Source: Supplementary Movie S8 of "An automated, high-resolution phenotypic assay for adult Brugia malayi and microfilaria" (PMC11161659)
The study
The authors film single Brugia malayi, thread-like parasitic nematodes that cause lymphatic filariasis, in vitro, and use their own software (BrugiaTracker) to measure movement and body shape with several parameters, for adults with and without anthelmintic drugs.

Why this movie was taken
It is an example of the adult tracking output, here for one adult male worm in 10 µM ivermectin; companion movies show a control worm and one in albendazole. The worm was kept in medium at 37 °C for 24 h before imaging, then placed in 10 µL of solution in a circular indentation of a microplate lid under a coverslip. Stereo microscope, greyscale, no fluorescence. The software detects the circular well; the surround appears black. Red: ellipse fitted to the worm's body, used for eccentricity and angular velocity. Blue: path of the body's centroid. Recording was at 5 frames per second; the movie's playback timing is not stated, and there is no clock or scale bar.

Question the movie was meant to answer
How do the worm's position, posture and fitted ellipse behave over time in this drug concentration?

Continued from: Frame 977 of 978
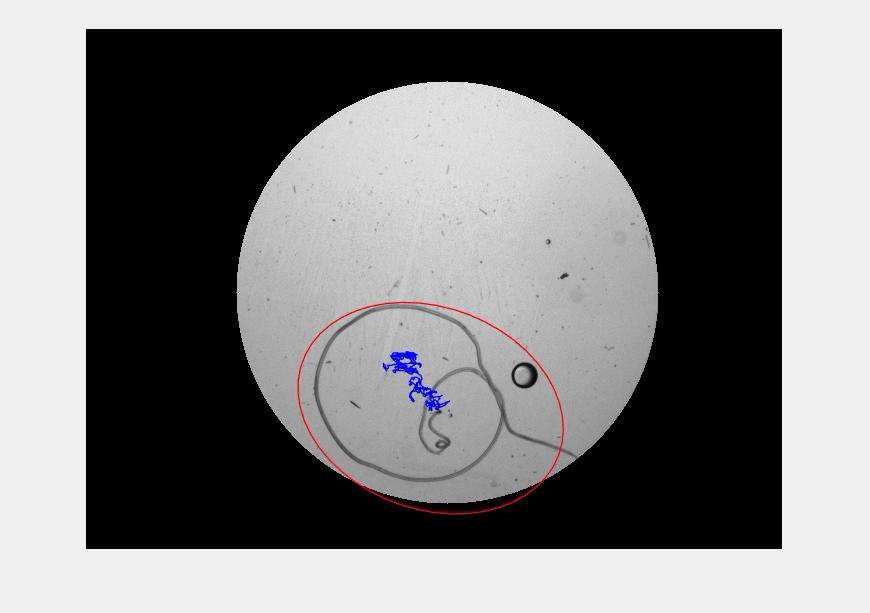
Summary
A filarial worm bends by contracting longitudinal muscle on one side while the other relaxes, with internal pressure and cuticle elasticity restoring its shape. This male kept doing so throughout the movie after 24 h in 10 µM ivermectin. If each movie frame is one recorded frame, it spans about 195 s.

The free end repeatedly swept and extended, and folded across the coils soon after the start (frames 17–35) and again before frames 541 (108 s) and 785 (157 s). These swings came mainly from the strand behind it: a bend of about 55°, a sixth of a well diameter from the tip, kept its place and side almost throughout. By frame 337 (67 s) small alternating bends lined the outer strand. Body length moved into the inner coil by frame 391 (78 s) and back to the broad loop by 501 (100 s). The loop then shifted toward the well edge by frame 663 (132 s). From about frame 825 (165 s), a sharp corner came and went on the far loop, which was round again at frame 977. The inner end, probably the tail, repeatedly lost and re-formed a tiny ring short of its hooked tip. Local muscle control therefore persisted, although the centroid's path per frame was about a quarter lower in the second half than in the first.

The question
The movie answers this clearly for one worm. Position changed little: the centroid shuttled within a small patch through frame 501, then drifted in small steps until about 825 and stayed there, roughly a seventh of a well diameter from its start. Posture changed continually (compare frames 1, 337, 541, 825 and 977). The ellipse rounded when the free end folded and elongated or tilted when it extended, so eccentricity and angular velocity partly report that end's swings. Values may be biased where the tip meets the detected well edge (663, 825, 977).

There was no paralysis, but movement was much smaller than in the companion untreated worm (Movie S6). The centroid's path was about 2.5 well diameters against 12, and the ellipse turned by about 3° per two frames against 22°. The albendazole worm (Movie S7) resembled the untreated one, at 11 well diameters and 20°. These figures assume equal frame intervals and compare one worm each, so they suggest slowing by ivermectin without proving it. Another study found that 1 µM reduced adult male motility by 24 h [PMC7726798].

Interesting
First, the standing bend near the free tip never reversed, while curvature just behind it changed freely. It could be held muscle tone, a drug effect, or a fixed set of the cuticle. The observation is clear; the cause is open. Tracing untreated worms the same way and relaxing the muscle would separate these.

Second, the inner end regained its tiny ring after repeated openings, while the tip beyond it moved separately (frames 541, 825, 977). This could be tonic ventral flexion under separate regional control, or a helical tail tilting in and out of view. Tail identity is moderately likely. Higher magnification and comparison with females would test it.

Third, the far-loop corner recurred while the neighbouring strand had different shapes (sharp at 825 and 951, absent at 977). The late returns fell on nearly the same stretch of body, but the one at 825 lay farther from the free end, which argues against a single fixed hinge. Local contraction is plausible; buckling or surface contact is not excluded. Repeating without a coverslip would test confinement.

Fourth, bending gave little travel. Most bends in the traceable strand waxed and waned where they were; one appeared to move toward the free end before frame 663. Poor coordination, little purchase, or simply smaller movements could explain this. Curvature maps across doses, in untreated worms and in media of different viscosity would help decide.

